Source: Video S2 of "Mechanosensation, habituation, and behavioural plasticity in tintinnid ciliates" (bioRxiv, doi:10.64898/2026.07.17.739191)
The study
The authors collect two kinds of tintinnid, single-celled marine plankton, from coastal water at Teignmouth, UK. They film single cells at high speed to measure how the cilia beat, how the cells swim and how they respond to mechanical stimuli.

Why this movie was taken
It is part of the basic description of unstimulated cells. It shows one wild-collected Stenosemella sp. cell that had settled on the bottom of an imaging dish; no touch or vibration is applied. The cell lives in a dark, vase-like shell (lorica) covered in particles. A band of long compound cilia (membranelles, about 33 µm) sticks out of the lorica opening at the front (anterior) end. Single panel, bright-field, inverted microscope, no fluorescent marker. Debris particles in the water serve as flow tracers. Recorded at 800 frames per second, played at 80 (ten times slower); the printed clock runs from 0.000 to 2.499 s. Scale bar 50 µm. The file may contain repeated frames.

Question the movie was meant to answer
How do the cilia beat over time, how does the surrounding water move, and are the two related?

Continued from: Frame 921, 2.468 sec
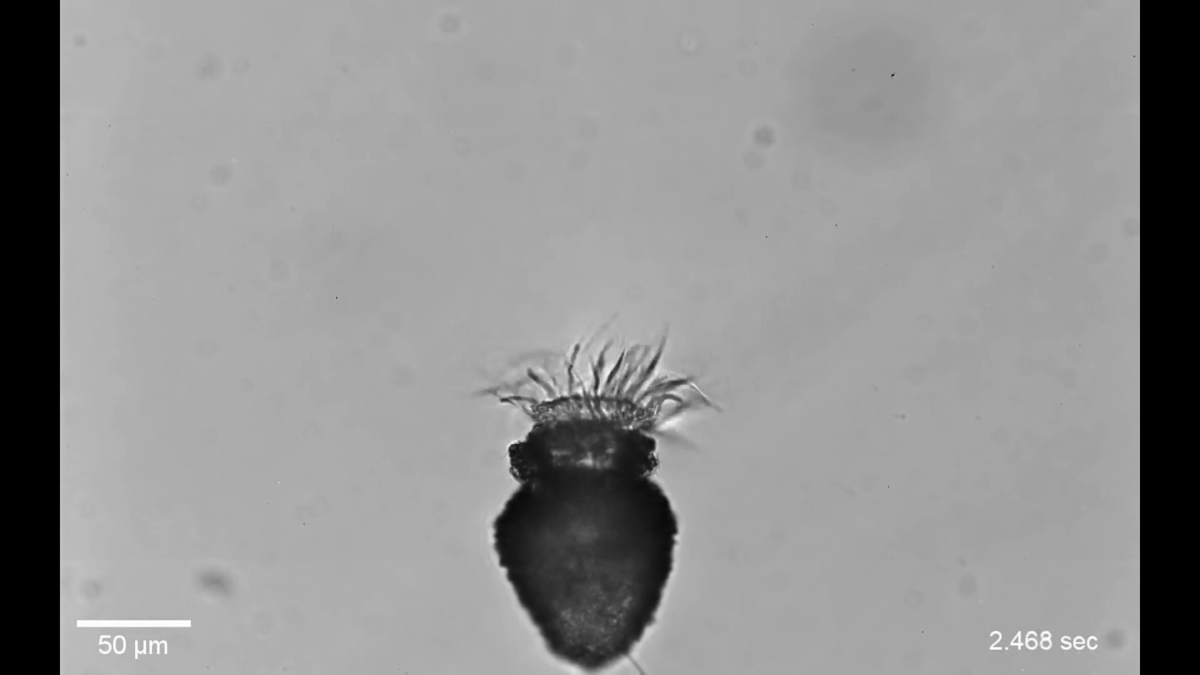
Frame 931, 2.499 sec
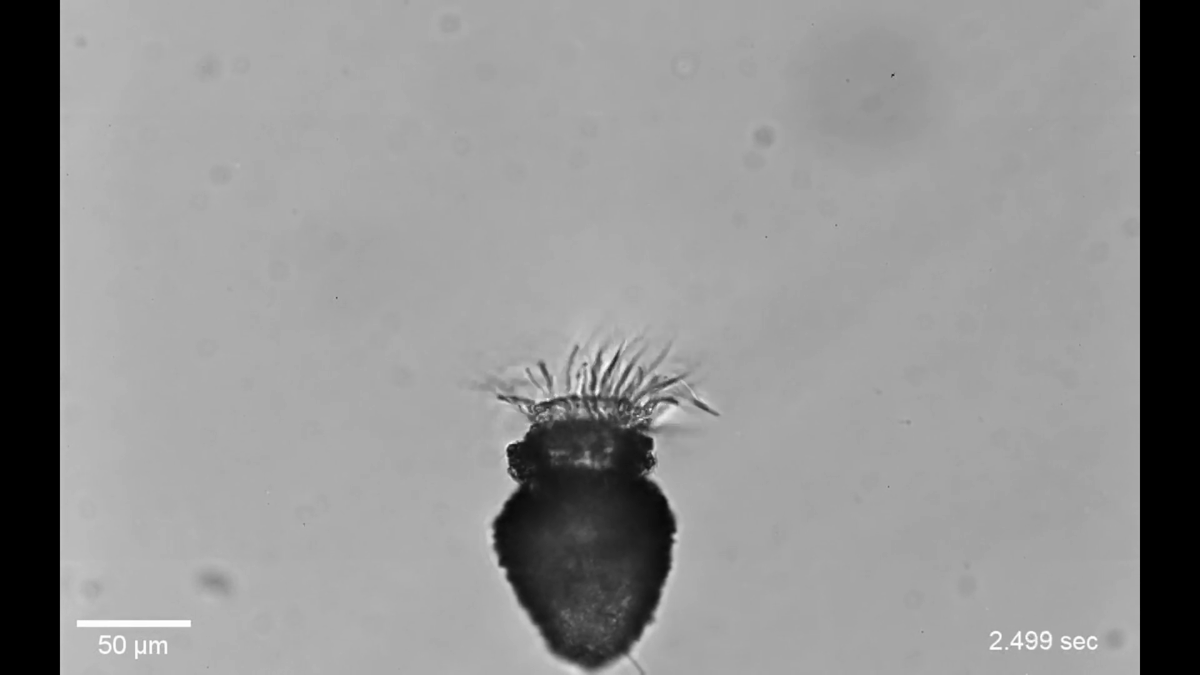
The Stenosemella is drawing water toward its mouth at nearly full strength again. An out-of-focus speck about 130 µm ahead of the ring, and slightly to one side, moves about 10 µm toward the cell between 2.468 and 2.499 s, or roughly 330 µm/s, as other tracers ahead of the mouth do. Beyond the flank that recovered last, faint specks move outward and backward at about 75 µm/s, so both parts of the feeding circulation are present, though that side remains weaker than before.

The ring beats at about 30 Hz and roughly repeats its posture over those 0.031 s. Within that beat, sharply hooked blades near mid-mouth at 2.473 s give way to a graded fan by 2.494 s; the wave direction after the reversal remains unresolved.

Across the movie, flow direction follows beat state: inflow at 31 Hz, outflow from about 47 Hz downward, then inflow again. The link is not simply one of rate, because water ahead of the mouth turned back while the ring still beat at about 36 Hz. Calcium control of stroke direction probably underlies the switch but is not measured here.

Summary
This Stenosemella is a ciliate that pumps water from inside a held lorica. Dynein bends each membranelle, and neighbours beat out of phase, so the work of pushing is shared around the ring. From 0 to about 1.88 s the ring beat steadily at about 31 Hz. Folded blades progressed across the mouth as a metachronal wave. Throughout, tracers came in from the front (up to 800-900 µm/s at 1.855 s) and left outward and backward beside both flanks (about 410 µm/s along the lorica at 1.241 s).

Between 1.883 and 1.889 s the rhythm broke. The blades adopted looped and hooked postures and beat at about 46-48 Hz, one tracer was expelled forward at up to about 1700 µm/s, and the whole circulation switched direction. The held cell and lorica probably tipped by several degrees soon after. The beat then slowed: about 42 Hz at 2.0 s, 36 Hz by 2.13 s, 34-35 Hz at 2.2 s and 32 Hz by 2.37 s. Outflow ahead of the mouth ended at about 2.14 s, but beside one flank water ran the reversed way until about 2.28 s. Inflow ahead was near its original strength by 2.42-2.50 s. The cell never withdrew. Calcium entry and clearance probably control the switch, as in other ciliates [PMC4588038], but were not measured.

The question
The movie largely answers the question. Beating over time is clear: steady at about 31 Hz (near-identical postures at 1.635 and 1.667 s), faster and reshaped from 1.889 s, then a gradual return to about 30-32 Hz by 2.4-2.5 s. Water movement is clear in direction: dozens of tracers show inflow in front and outflow at both sides before the reversal, and fewer show the opposite circulation from about 1.89 to 2.14 s and a patchy recovery after it.

The two are related at the level of beat state, because tracers turned around within milliseconds of the posture change. They are not related by rate alone: water ahead of the mouth turned back while the ring still beat at about 36 Hz, and the feeding current was still at less than half strength there at about 33 Hz. Stroke shape and direction probably matter more. Within a feeding beat, speeds 35 µm or more from the ring varied by no more than about 15%; pulses closer in were not resolved. With one cell and one reversal, this is a single strong example.

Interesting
First, the reversal began without an applied stimulus, just as a tracer came within about 10 µm of the visible blade tips. It could be spontaneous or a response to the particle. I am sure of the timing but not of the cause. Comparing reversal rates in particle-free and particle-rich water, or delivering single beads, would test this.

Second, onset took less than a beat, while the rate declined smoothly over about 0.5 s and flow recovered later still. This could reflect rapid calcium entry and slower clearance. I am sure of the decline and unsure of the mechanism. Calcium imaging, or calcium-channel block during high-speed filming, would test it.

Third, flow recovered about 0.14 s earlier ahead of the mouth and beside one flank than beside the other. The membranelles may switch back unevenly around the ring, or the tipped cell may have steered its current. I am moderately sure of the delay, which rests on three to five tracers, and unsure of the cause. Filming reversals of cells held firmly and seen from the front would separate the two.

Fourth, the reversal occurred without withdrawal, so the ciliary and contractile responses can be separated. They may have different thresholds. I am confident for this event only. Graded mechanical stimuli, scoring both responses in many cells, would show whether withdrawal needs a stronger input.

